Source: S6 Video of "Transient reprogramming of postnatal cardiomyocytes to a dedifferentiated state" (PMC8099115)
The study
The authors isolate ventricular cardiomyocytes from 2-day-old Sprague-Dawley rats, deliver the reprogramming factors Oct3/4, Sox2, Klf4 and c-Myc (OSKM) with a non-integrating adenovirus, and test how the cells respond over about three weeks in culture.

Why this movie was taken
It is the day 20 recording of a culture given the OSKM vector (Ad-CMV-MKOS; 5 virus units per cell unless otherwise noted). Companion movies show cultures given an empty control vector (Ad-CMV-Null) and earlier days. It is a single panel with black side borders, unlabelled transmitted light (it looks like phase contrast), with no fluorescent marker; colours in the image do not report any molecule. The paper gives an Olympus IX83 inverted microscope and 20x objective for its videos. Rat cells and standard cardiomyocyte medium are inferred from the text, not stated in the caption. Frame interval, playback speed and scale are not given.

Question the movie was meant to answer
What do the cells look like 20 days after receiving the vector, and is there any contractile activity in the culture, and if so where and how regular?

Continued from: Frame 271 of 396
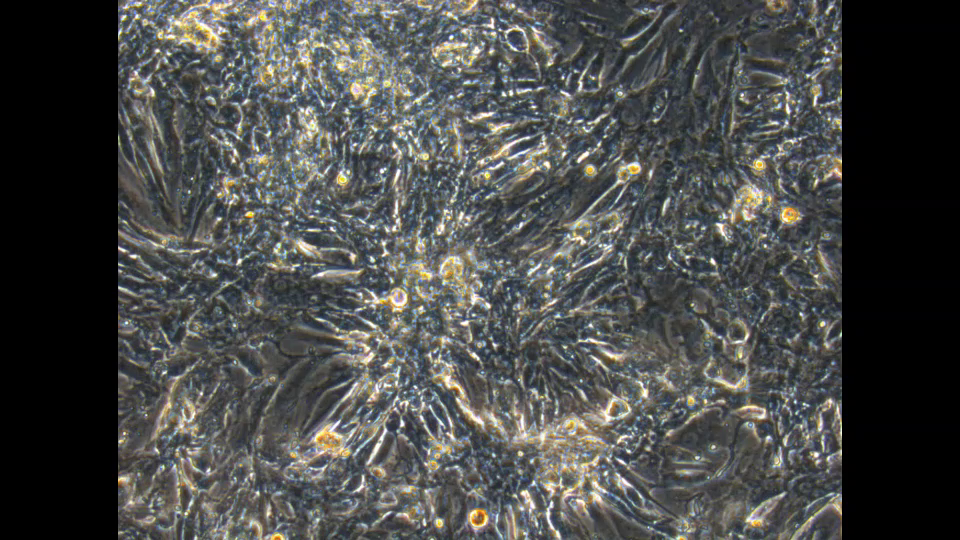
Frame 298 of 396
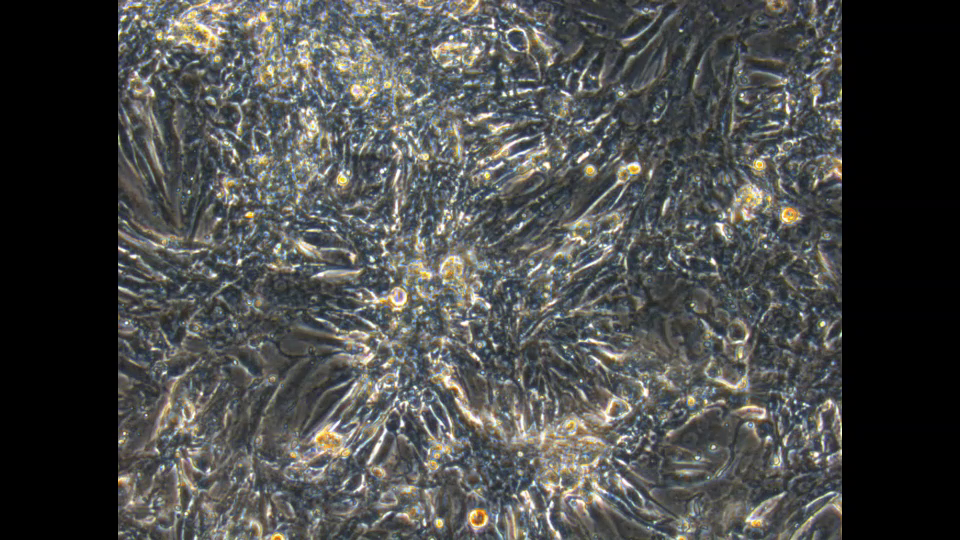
The clusters finish relaxing and then stay at rest, with no further contraction. The last of the return is seen to about frame 277, when the embedded cell in the upper cluster and the round cell on the central cluster regain their resting spacing and the lower cluster stops loosening. After that they keep their positions through frame 298. The slow tail is expected as the last calcium is removed and viscous, stretched tissue settles.

The beats starting at 235 and 259 were about 24 frames apart, so a steady rhythm predicts another near 283. Every contraction so far has lasted some 15 frames or more, so one of similar strength could not be missed. This run therefore stopped after two beats, as the one starting at frame 100 did. Surviving myocytes may lose their trigger for a time, through unstable spontaneous depolarisation or calcium release, or a wave arising outside the view may fail to arrive; the movie cannot tell these apart.

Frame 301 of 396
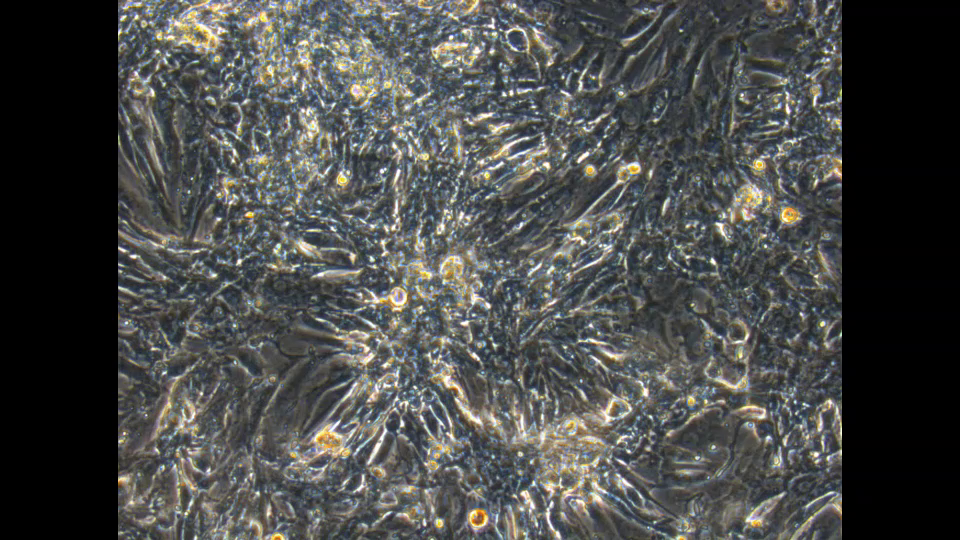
The culture remains at rest. The cells of the upper, central and lower clusters keep their resting positions, and neither the embedded cell in the upper cluster nor the round cell on the central cluster moves in the direction of a beat. The slight change in the round cell's outline and in the fine strands near it comes from a video refresh at frame 301 and does not report shortening.

This tells us only that the pause continues. It is already longer than the 24 frames between the two beats of each pair, so the silence is a break in triggering, or in the arrival of excitation, and not a slightly late beat. A renewed pull of the upper and central clusters apart, as in the earlier beats, would show that the tissue still responds.

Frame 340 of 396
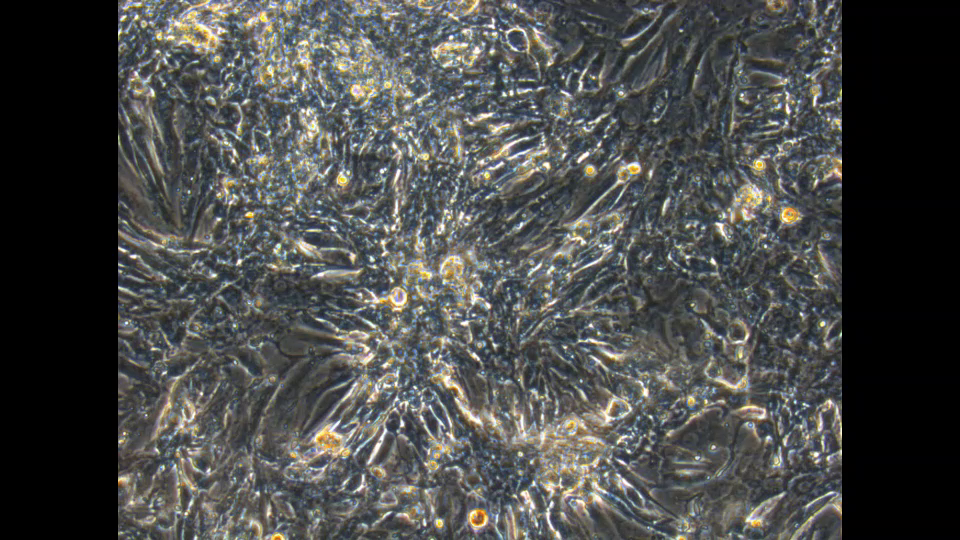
The culture remains at rest throughout. The round cell on the central cluster keeps its outline and position through frame 340, the upper cluster does not pull away, and the radiating bundles and the lower cluster stay in place.

A contraction like the earlier ones, each lasting about 15 frames or more, would have been obvious, though twitches of single cells could be missed. The rest has now lasted more than 60 frames, shorter so far than the one before frame 235, which lasted nearly 90. Such unequal pauses fit short runs of beats with variable gaps better than steady pacing. Surviving myocytes probably keep their contractile machinery through such pauses but receive no trigger, or no excitation reaches them; another contraction with the same pattern would support this.

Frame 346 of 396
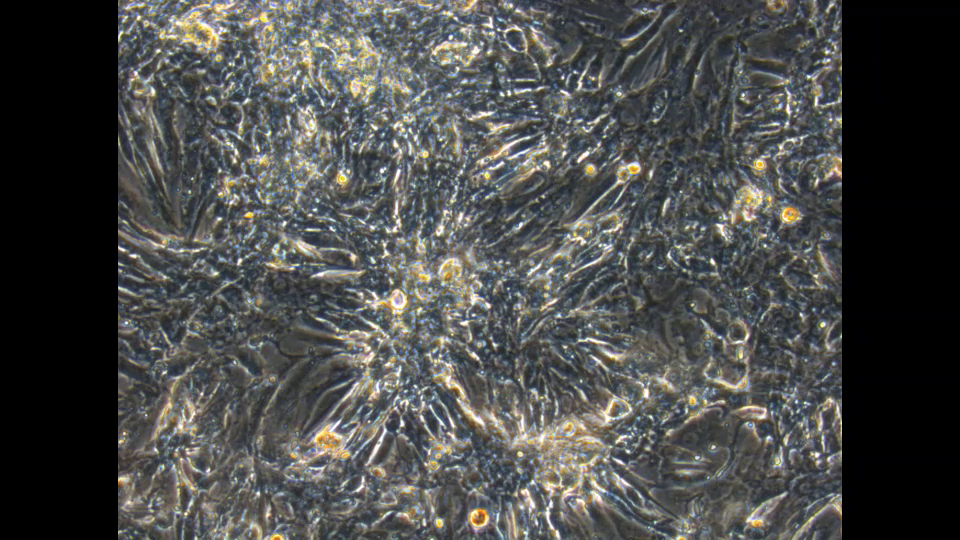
The clusters contract again, ending the pause. They hold still through frame 342. At frame 343 the embedded cell in the upper cluster has begun to move away from the central cluster and the round cell on the central cluster to move the opposite way; by frame 346 both have reached nearly full displacement, the round cell has narrowed, and its larger neighbour has followed it. The lower cluster gathers toward its own centre over the same frames. The small rounded cell between the clusters and the flat cells move much less.

The pattern and size match the earlier beats, so the same coupled groups of surviving myocytes have probably fired, released calcium and shortened, stretching the tissue between clusters. This onset comes 84 frames after the one at 259, against 24 between those at 235 and 259, so firing is irregular. The intervening quiet reflected missing excitation or spread, not lost contractile machinery. Recovery is not yet visible.

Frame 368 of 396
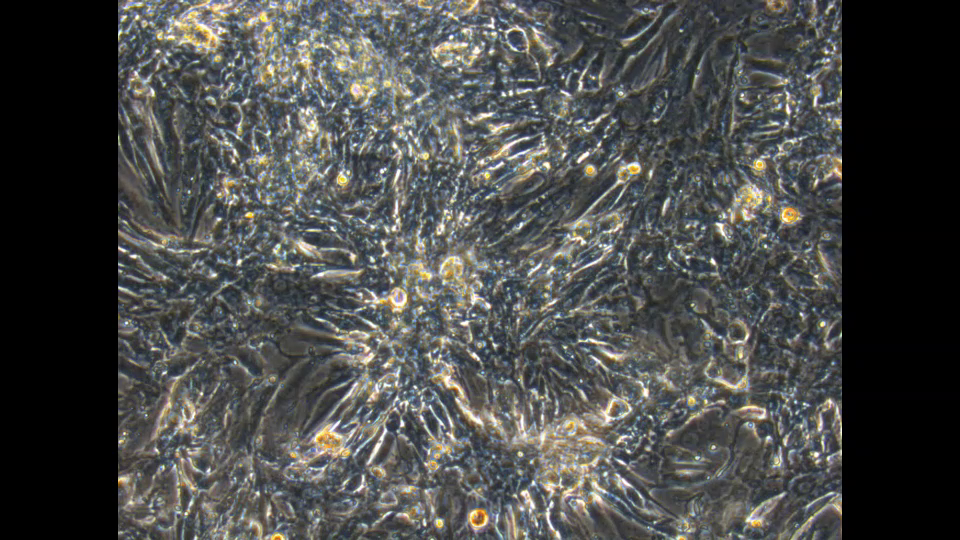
The clusters hold their contraction, relax, and at the very end begin another beat. The upper and central clusters stay fully apart to about frame 351. From frame 352 the embedded cell in the upper cluster and the round cell on the central cluster move back toward each other, the round cell regains its outline and the lower cluster loosens; all are close to rest by about frame 361. At frames 367 to 368 the same two cells have moved apart again by a small but matching amount, and the upper cluster softens.

The abrupt pull, brief hold and slower return repeat the earlier beats, so calcium release, reuptake and sarcomere shortening seem to run a similar course each time, although the pauses between beats differ greatly. The irregularity therefore lies in triggering or spread of excitation. The new movement starts about 24 frames after the onset at 343, when the two earlier pairs predict a second beat, so it is probably the start of one and not chance variation.

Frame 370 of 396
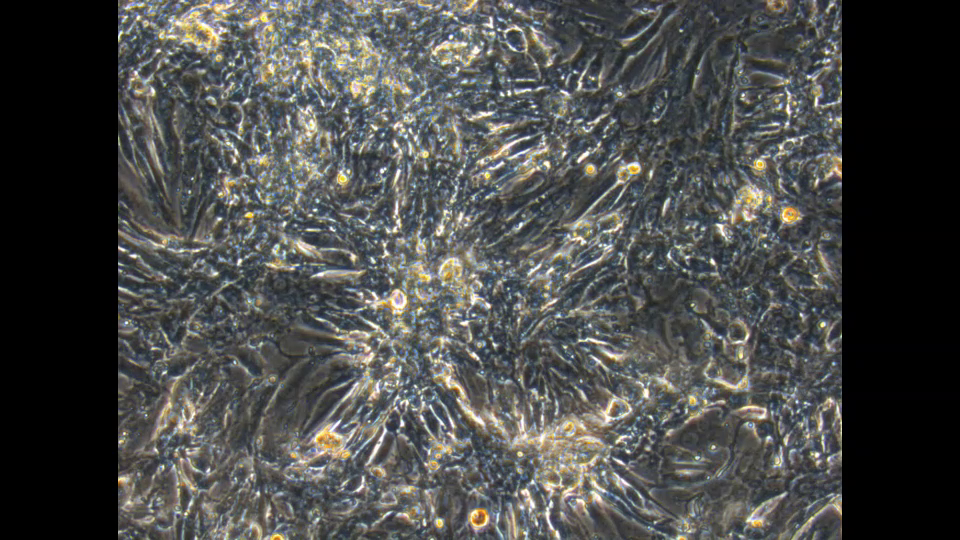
The second beat of this run reaches nearly full contraction in one step. The embedded cell in the upper cluster, which had just begun to move at frame 367, is carried well away from the central cluster, while the round cell on the central cluster moves the opposite way and narrows. The larger neighbour follows it, and the lower cluster gathers inward. Cells in the tissue between the upper and central clusters move a little with the upper cluster, as that tissue is stretched. Flat cells and distant rounded cells move much less.

The onset comes about 24 frames after the one at 343, as between 100 and 124 and between 235 and 259. Three pairs with the same short interval, separated by long and unequal rests, favour short runs of beats over random single firings. A myocyte group that fires repeatedly once triggered and then falls silent would produce this, as would excitation arriving in pairs from outside the view. Recovery is not yet visible.

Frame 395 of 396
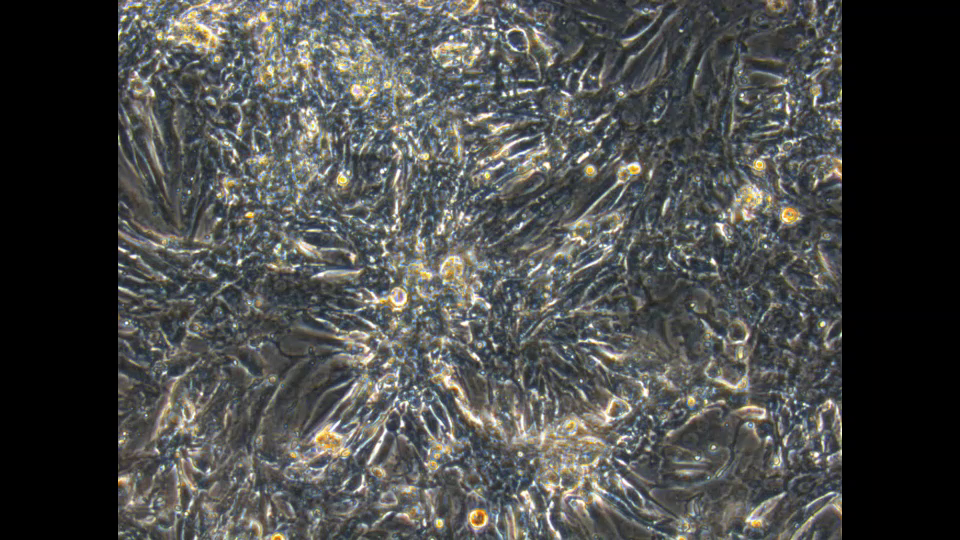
The clusters relax from the second beat of this run. They are fully contracted to about frame 375. From frame 376 the embedded cell in the upper cluster and the round cell on the central cluster move back toward each other, most of the way by frame 382, and the lower cluster loosens. By about frame 385 all are close to rest, and they stay so through 395, while the flat cells barely move. The recovery again fits calcium removal, sarcomere lengthening and elastic recoil.

This is the sixth beat with onset and recovery visible, and the third pair. A third beat in this run would be due about frame 391, but none appears by the end. At day 20 this OSKM-exposed culture therefore still contains contractile tissue, most likely surviving cardiomyocytes. It contracts together across the clusters in view and in intermittent runs. The movie cannot show whether those cells expressed OSKM, and only comparison with control cultures can show whether exposure reduced beating.

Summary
Neonatal ventricular myocytes beat when an action potential triggers calcium release and sarcomeres shorten; calcium removal and elastic recoil then restore their length. At day 20, this crowded OSKM-exposed culture contains elongated cells in bundles converging on multilayered clusters, with flat, probably non-muscle cells between them. The movie opens during a contraction that relaxes by about frame 16 to 22. Six further beats follow, starting near frames 100, 124, 235, 259, 343 and 367, all alike in pattern and nearly alike in size. In each, the upper, central and lower clusters and smaller foci gather inward together, the tissue between the upper and central clusters is stretched, and flat cells move least. The pull takes a few frames, the hold is brief and the return is slower, ending near 121, 148, 253, 277, 361 and 385. Between pairs of beats the tissue rests fully. Surviving cardiomyocytes are the likeliest source, with many neighbours dragged passively.

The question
The movie answers the question largely. The culture is dense and mixed, and contractile activity spans the clusters in view, starting in all of them within one image (three frames). It is irregular: three pairs of beats, each with onsets about 24 frames apart, and 111 then 84 frames from the second onset of one pair to the first of the next. Rates in real time cannot be given. The day 20 Ad-CMV-Null recording also beats sparsely and irregularly, with four single beats in 318 frames, 72 to 105 frames apart, converging on similar clusters. Sparse beating and clusters are therefore not peculiar to OSKM in these fields. With one field each, and unknown frame timing, the movies cannot show whether OSKM changed beating, nor whether the contracting cells expressed it.

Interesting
1. Beats came in three pairs with the same short interval and long, unequal rests; the opening contraction may have been the second of another pair. The Null recording shows single beats. Bursts with pauses have been described in neonatal rat cultures on a soft substrate (PMC4452796). An unstable pacemaker, triggered calcium release or re-entry from outside the view could give a pair. I am sure of the pairs, not of their cause or of any link to OSKM. Many fields per treatment, with voltage and calcium dyes and pacing, would test it.

2. Separate clusters contract together although flat cells lie between them. Excitation probably travels along the myocyte bundles, or through coupled non-muscle cells, which are known to slow conduction (PMC7113375). The synchrony is well supported to within one image; the route is a guess. Fast calcium imaging, then troponin and connexin 43 staining, would reveal it.

3. Bundles converge on thick clusters, and these are the centres of inward pull in both treatments. Repeated and long-term tension may have compacted the tissue, or cells may have grown outward from aggregates. The arrangement is clear, its origin uncertain. Time-lapse from plating, with myosin inhibition and troponin, vimentin and OSKM staining, would distinguish these.

